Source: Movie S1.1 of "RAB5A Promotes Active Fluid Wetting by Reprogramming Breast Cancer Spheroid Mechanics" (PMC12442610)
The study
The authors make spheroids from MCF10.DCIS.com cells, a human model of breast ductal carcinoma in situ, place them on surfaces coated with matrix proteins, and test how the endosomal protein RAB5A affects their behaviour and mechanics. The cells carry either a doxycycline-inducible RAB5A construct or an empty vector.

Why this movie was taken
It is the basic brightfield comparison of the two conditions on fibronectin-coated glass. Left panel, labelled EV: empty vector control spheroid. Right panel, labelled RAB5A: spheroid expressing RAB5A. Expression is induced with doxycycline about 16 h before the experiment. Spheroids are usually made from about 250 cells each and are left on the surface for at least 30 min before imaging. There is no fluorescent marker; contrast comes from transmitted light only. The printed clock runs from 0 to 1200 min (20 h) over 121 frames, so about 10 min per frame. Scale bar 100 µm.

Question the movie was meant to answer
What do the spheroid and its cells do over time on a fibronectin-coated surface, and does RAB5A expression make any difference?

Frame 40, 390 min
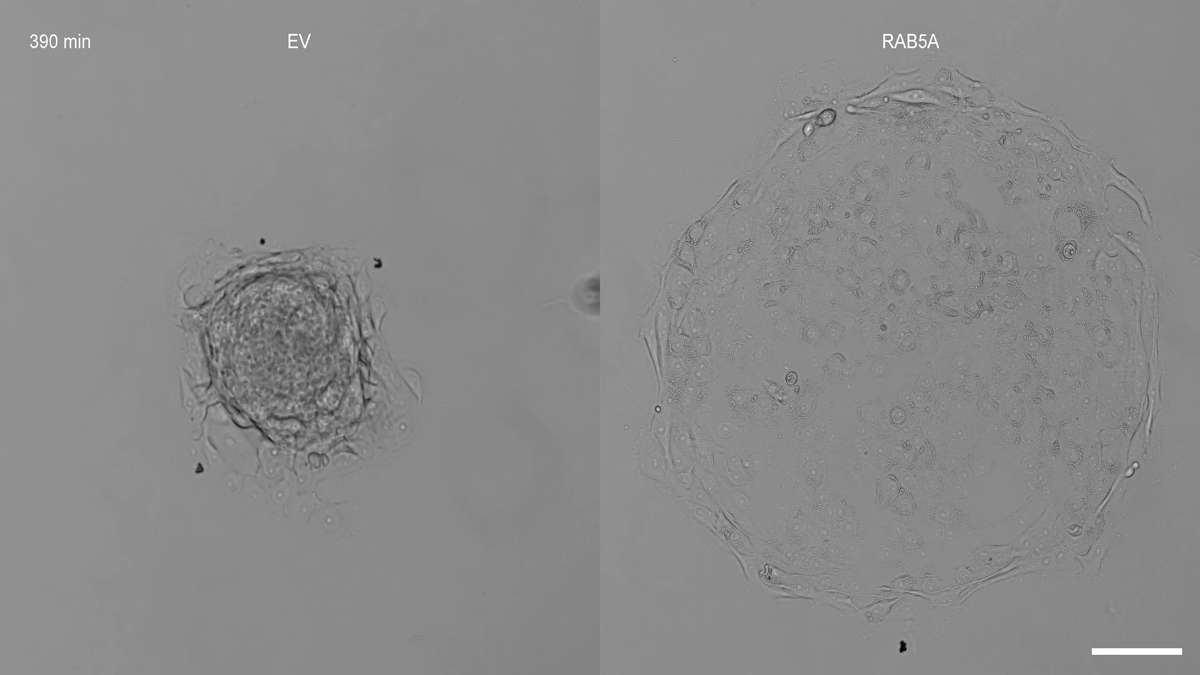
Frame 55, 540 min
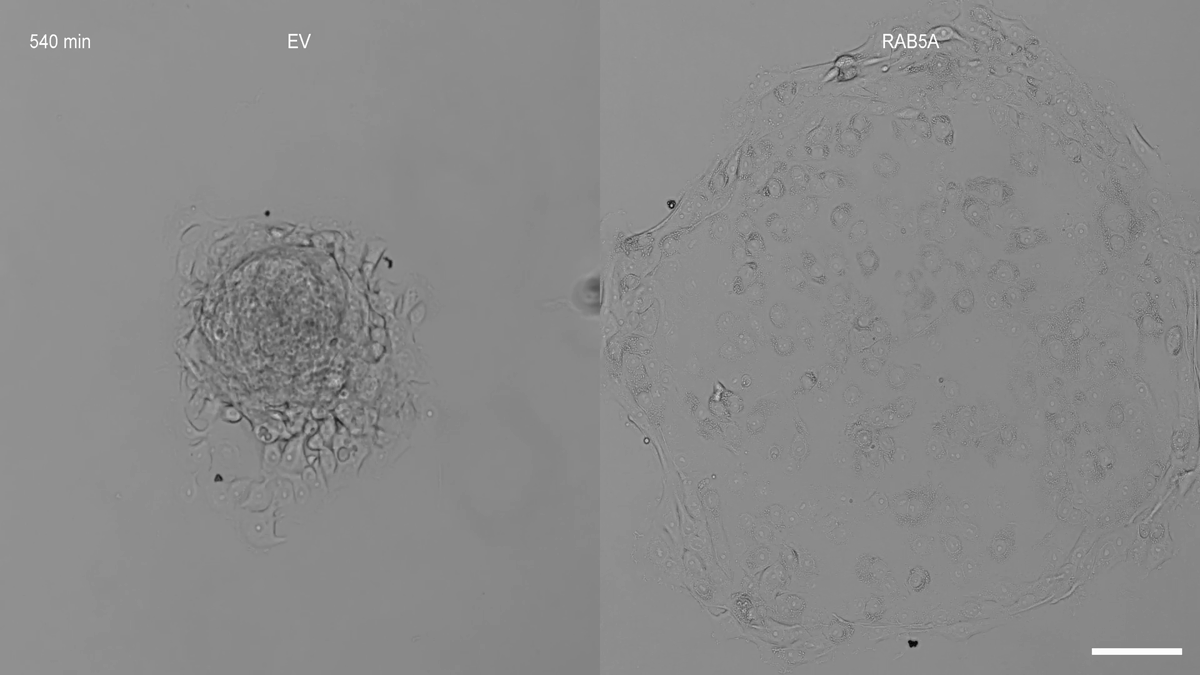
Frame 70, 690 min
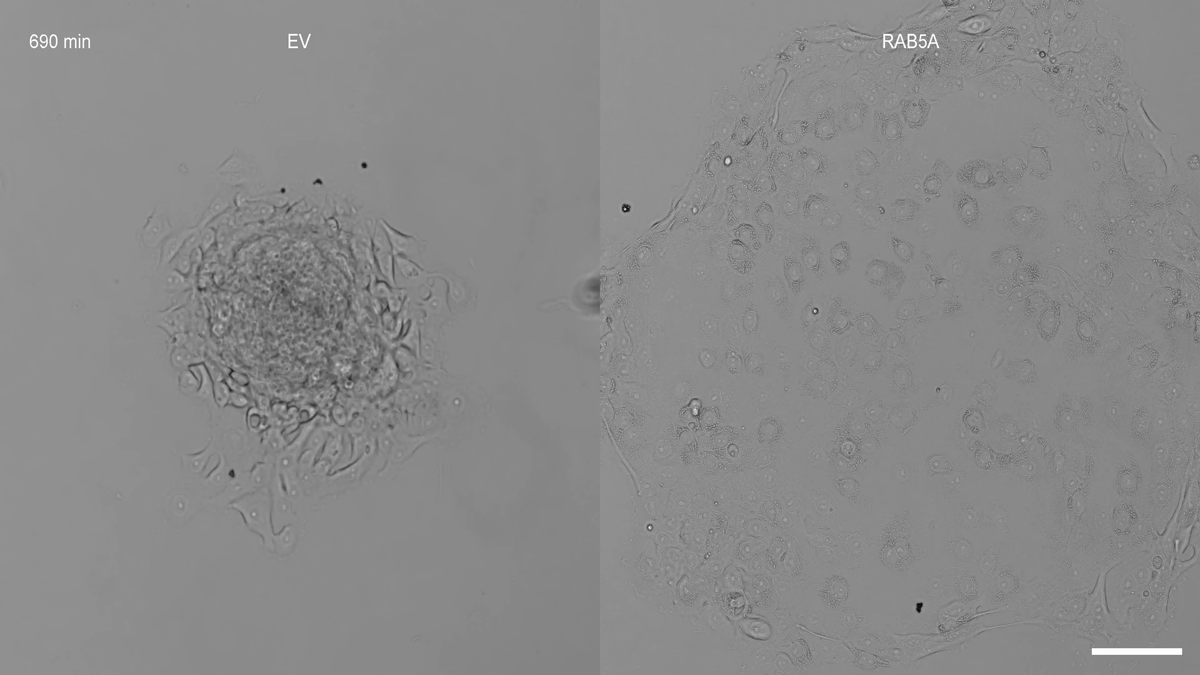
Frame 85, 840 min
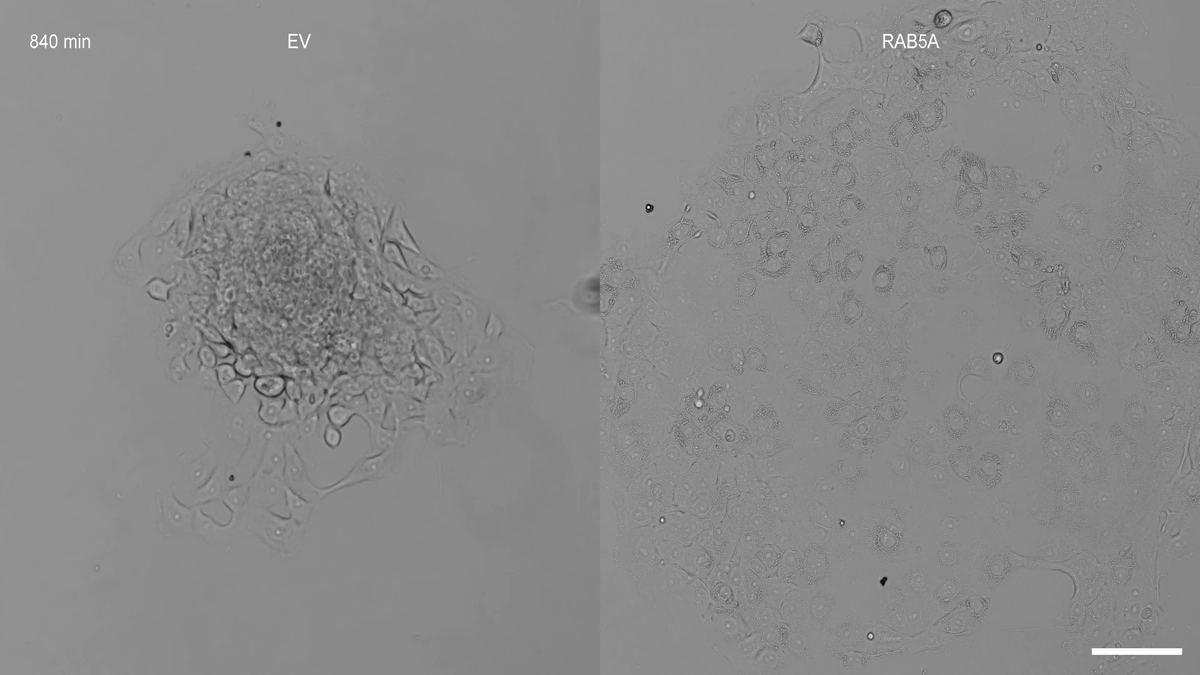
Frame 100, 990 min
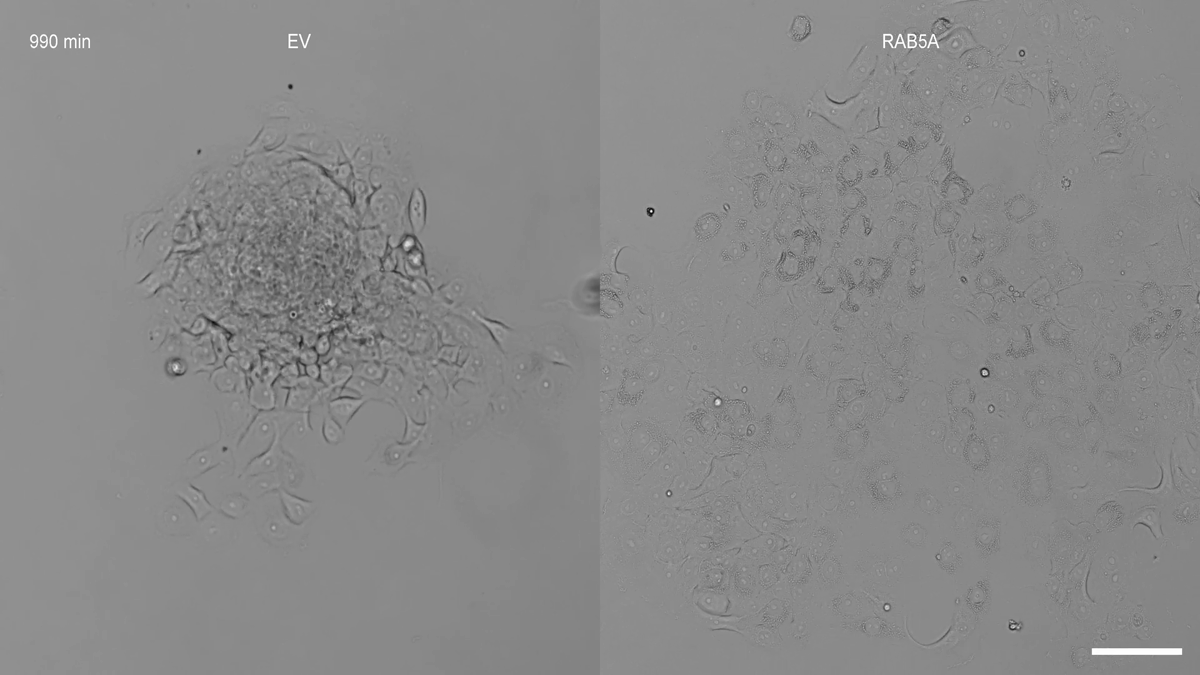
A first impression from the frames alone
The fully spread RAB5A layer overshoots, tears and recoils. Seen: outward flow stops at about 660-690 min, a rim slit is already present by 610 min, and the interior then shrinks, fastest around 860-920 min. Known: active dewetting occurs in epithelial layers when contractility beats adhesion. Inference: the same state that speeds wetting may leave the layer mechanically unstable once its reserve is spent. The background does not predict a reversal.

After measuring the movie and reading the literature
Spread tumour-cell sheet briefly pulls back inward
In one movie, a cluster of breast cancer cells that had flattened outward for about 11 hours reversed, and its interior shrank by roughly a fifth over about 5 hours while bands at its rim came apart, but nearly all the ground it had covered stayed covered.

What is missing comes first: no traction, adhesion or perturbation data exist for the hours in question, and no second spheroid confirms the event by two methods. Cause is untested.

What is seen is solid for one spheroid. A RAB5A spheroid on fibronectin flattens into a thin sheet, growing at 20-26 %/h. Growth decays, reaches zero at 660-710 min and becomes -8.0 %/h (95% -9.6 to -6.6) at 840-890 min. The method returned imposed strains, including zero, correctly, and all four quadrants moved inward together. Tracked features agree: the area they span grew 1.63-fold in frames 37-55 and shrank to 0.80 in frames 73-91. A slit opens behind the lower-right rim by 610 min and becomes a bay; upper-left rim bands come apart between 730 and 890 min. Image sharpness rose meanwhile, so focus may have shifted, though that cannot make a 20% convergent flow.

The scale needs narrowing. Covered area falls only from 0.865 to 0.82 of the field. The interior gathers while the margin mostly stays. "Active dewetting" is too strong.

The repeat is poor. Counting this movie, 1 of 4 RAB5A spheroids measured shrinks clearly. The second fibronectin spheroid has negative late flow, but its tracked features do not shrink. The collagen spheroid only stops. The actin-labelled one is still growing at 13 %/h when its movie ends at 720 min. EV panels, 3 of 3, never shrink significantly, but they never finish thinning and so cannot isolate RAB5A.

Two readings remain nearly level. A thinned contractile sheet may relax as its rim loses coherence (about 45%); the order of events fits, and the paper reports a stiff rim cable. Or the sheet simply loses outward direction and rearranges, with tears incidental (about 40%). The paper's group data favour the second: radial order settles at about 0.53 on fibronectin by 20 h and near 0.5 to 40 h on nanopatterns, where a RAB5A spheroid is still broad at 20 h. Blebbistatin curves lean slightly to the first, but from two experiments and with the whole course delayed.

The paper already states that motion turns random or inward after 12 h, and ties late slowing to monolayer tension. What is left as new is a measured interior contraction with rim break-up in one spheroid. Figure S1's area curves could not be displayed. A wider field, replicates to 20 h and late traction maps would decide.

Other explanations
1. Ordinary loss of outward direction, then rearrangement and crowding, with tears incidental: about 40%. For: radial order falls to about 0.53 (fibronectin) and 0.50 (collagen I) by 20 h and stays near 0.5 to 40 h on nanopatterns; coverage barely falls; flow returns to zero. Against: -8 %/h in all quadrants of this spheroid is organised, not random. 
2. Active dewetting with margin retreat: about 6%. For: local bays. Against: 5% coverage loss; S2.1, S2.2 and the 64-nm RAB5A spheroid in Figure 3h remain spread at 20 h. 
3. Light, medium or handling stress: about 6%; not excluded. Against: the EV panel grows over the same clock, but it is a separate field. 
4. Drift, defocus or estimator artefact: about 3%. Against: known-strain and zero tests, four-quadrant sign, tracks. Sharpness did change, so focus is not fully excluded as a minor bias.

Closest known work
Nearest opened: PMC12442610, the source. Same: late slowing and random or inward motion. New here: a measured interior contraction and rim break-up in 1 spheroid. 
PMC11908352 (opened, passages only): same cell line, wetting as traction against contractile intercellular stress; no retraction passage was found in what was read. 
PMC8514103 (abstract only): HRAS turns a confined monolayer on soft substrate into a 3D aggregate through adhesion and peripheral tension; a full reversal, unlike this one. 
PMC7645651 (abstract only): insect serosa expands, then compacts with stress release. 
Earlier work on active dewetting of epithelial monolayers is a recalled lead; my searches did not return it and it was not opened.

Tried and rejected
Uniform drift and estimator bias: rejected. Whole-margin retreat: not supported. Rim rupture as cause of the stop: not supported, since slowing starts near frame 37. General reversal of RAB5A sheets: not established; S2.1 tracks and S2.2 flow went against it, S4.1 ends too early. S2.2 late tracks failed (6 of 150), so are not evidence. My first draft called focus stable and S4.1 unviewed; the first was wrong, the second is now done.

